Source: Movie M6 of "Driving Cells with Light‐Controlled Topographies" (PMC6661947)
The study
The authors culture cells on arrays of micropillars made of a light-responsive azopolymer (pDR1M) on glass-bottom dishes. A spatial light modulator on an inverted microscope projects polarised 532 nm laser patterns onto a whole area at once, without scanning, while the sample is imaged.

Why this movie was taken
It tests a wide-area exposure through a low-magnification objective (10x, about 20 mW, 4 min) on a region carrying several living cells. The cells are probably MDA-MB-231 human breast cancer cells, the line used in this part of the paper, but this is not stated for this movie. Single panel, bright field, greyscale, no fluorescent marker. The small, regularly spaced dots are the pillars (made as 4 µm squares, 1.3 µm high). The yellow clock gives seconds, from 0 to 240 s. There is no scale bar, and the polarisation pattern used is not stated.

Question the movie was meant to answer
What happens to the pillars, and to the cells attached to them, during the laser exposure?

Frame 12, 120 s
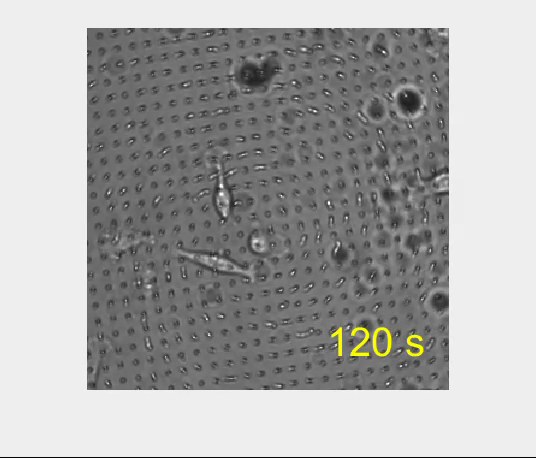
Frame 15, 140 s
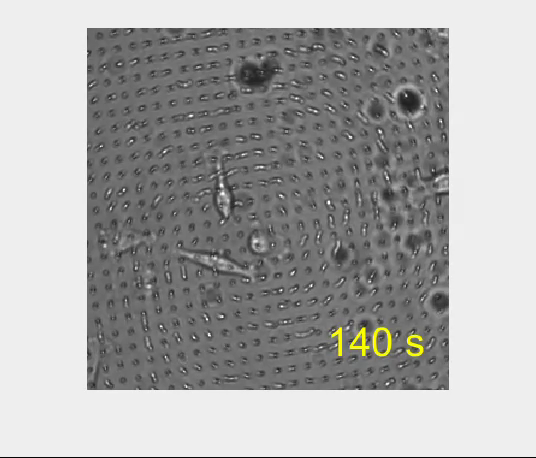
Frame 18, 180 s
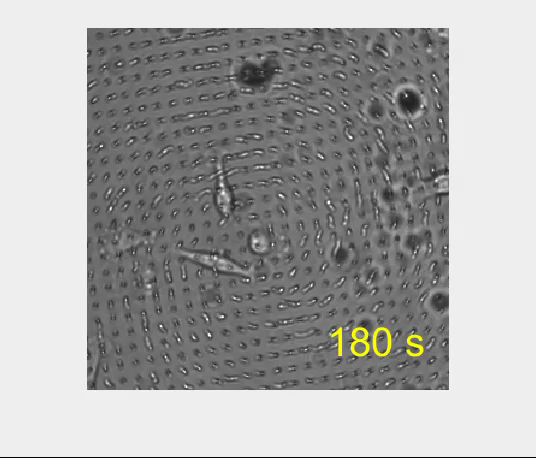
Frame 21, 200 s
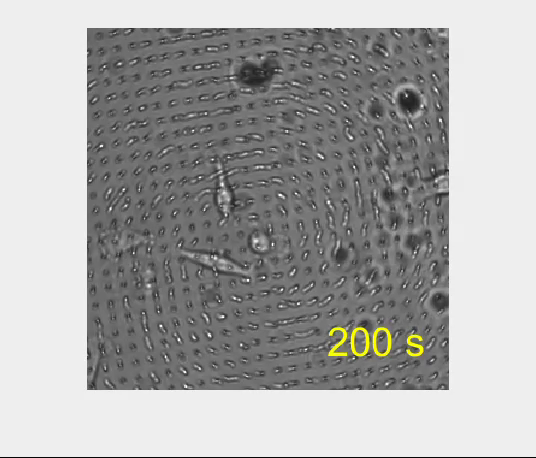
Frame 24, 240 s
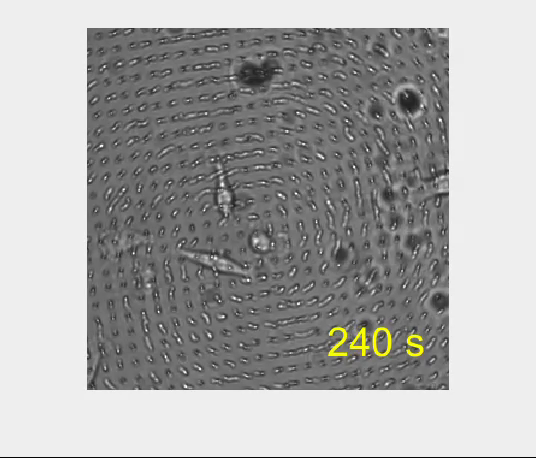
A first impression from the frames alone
Thin membrane gives way one cell at a time while thick shafts and bodies hold. Seen: the spindle's broad foot fades first (from about 90-100 s), then the upper cell's terminal fan (from about 130 s). The compact cell's lamella becomes beaded at about 140-180 s, and the flat cell's margin falls still after about 180 s. The shafts and main bodies stay in place. Known: thin lamellae rest on young, weak adhesions, while shafts are held by firmer anchors. Inference: the staggered order could mean each lamella lets go when the posts beneath it pass a local strain, which would make the cells local strain sensors. A purely global light or heat dose would more simply predict near-synchronous change, unless the cells differ in sensitivity.

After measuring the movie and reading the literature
Cell edges let go at different times
While a green laser stretches the tiny posts beneath them, some cancer cells lose their thin edges one after another, and in the few edges and cells that could be measured the order did not follow how far the nearby posts had stretched; what makes them let go was not tested.

Untested first: the cause. No movie with cells separates light from post movement, and no unexposed cell has a usable baseline.

What is seen. Breast-cancer-like cells sit on light-responsive posts that stretch into rings. Thin margins are lost in turn while bodies stay. On two cells, four regions dim: the spindle's left foot (20% to 7% above background, half-way at frame 11), its right end (17% to 7%, frame 15), and two parts of the upper cell's fan (frames 14-15). Body brightness is steady and drift is at most 0.3 px. One flat cell, already ruffling before the laser, quietens after about 180 s. Beading of the compact cell is insecure, and 'shafts hold' is only roughly true, since the upper shaft dims by about a third.

Do edges obey a common local strain threshold? These few cases speak against it. Posts near the fan change by a set amount at frame 8, those near the foot at frame 11, yet the foot goes first; the post score at half-loss is 8.3 at the foot and 14-16 at the fan, with separate error ranges. The spindle's right end is not clearly different from the foot once the nearest posts are left out. The fan regions share one cell and many posts, and the score can include cell change.

Movie M14 adds eight irradiated cell sites. By frame 47 three round up or clearly retract and five stay largely spread. Final post aspect ratios overlap: 3.2-3.9 against 3.3-4.3. One spindle recoils within about 15 s; just before, its posts are stretched less than at four other sites but more than at three. One cell makes its main retraction after the laser is off. In M5 the single masked cell keeps its outline until focus shifts, but it is spared both light and post movement.

Best reading, inferred at about 55%: exposure weakens thin margins and each cell lets go by its own adhesion and tension. A delayed mechanical response and ordinary motility remain open.

In print. The passages read report no noticeable phototoxic damage in M6 and no edge loss. Deaths over 17 h are about 2% in controls and 6-8% in irradiated cells; such counts would miss retraction within minutes. The legend's 30 s conflicts with the clock. The nearest paper opened shows cytoskeletal motion on light-driven pillars of the same polymer. What is left as new is small: edge loss cell by cell, not tracking local post stretch, in a handful of cells.

What would decide it: equal light on inert posts, and light that moves posts without striking the cell, with labelled adhesions.

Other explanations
(a) Simple common local-strain threshold (first reader's idea): for, edges on moving posts do go, and foot and right end alone would fit one threshold within error; against, fan order reversed, overlapping post stretch at 3 releasing and 5 holding M14 sites, 1 retraction after laser-off. About 10%.
(b) Delayed or cell-specific mechanical response to post movement: fits everything in (a)'s 'against'; not separable from light here. About 18%.
(c) Ordinary motility unrelated to exposure: for, the flat cell ruffles before the laser, and 5 of 8 M14 cells do not let go; against, several losses within 3 min, abrupt rounding in M14, and 1 stable masked cell in M5. About 15%, because no unexposed cell on moving or still posts was filmed with a usable baseline.
(d) Focus or masking by bright posts: contributes to beading and fan values; cannot explain steady bodies, drift at most 0.3 px, or the M14 rounding. About 2% for the whole pattern.

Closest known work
Nearest, opened by keyword: PMC12188518. Same: pDR1m pillars light-deformed under living cells, cytoskeleton motion after 60 s illumination with viability kept. Differs: HT22 cells, single-cell stimulation; no staggered margin loss in the passages read. Left as new: minute-scale, cell-by-cell edge loss that does not track local post stretch, in a handful of cells, cause unknown.
PMC9355574 (opened by keyword): pDR1M inscribed under stem cells; no major toxicity.
PMC11974106 (opened by keyword): moving hydrogel topography; no selective detachment of normal fibroblasts, all vimentin-null fibroblasts detached after repeated rounds; release depends on cell state, over hours.
PMC8718804 (opened by keyword): high-intensity blue light lowers PC3 motility over hours; different wavelength.
PMC11347283, PMC12086769: search results only.

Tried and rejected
Post aspect ratio in the main movie: too noisy (median only 1.13 to 1.23, visibly elongated posts missed); replaced by a change score, which can include cell change. Ring choices that leave out the nearest posts were tried, and the foot-to-right-end difference did not survive them. No clear dependence of post change on distance from the fitted pattern centre, so dose ordering is unusable. Fan right lobe and one fan left box rejected for post intrusion. M5 contrast boxes (body SD 43.8 to 43.1 and tail 38.0 to 37.7 by frame 92) include posts and are insensitive to thin membrane. M14 activity at laser switches ignored. Searches for retraction within minutes under light or heat gave no direct match.

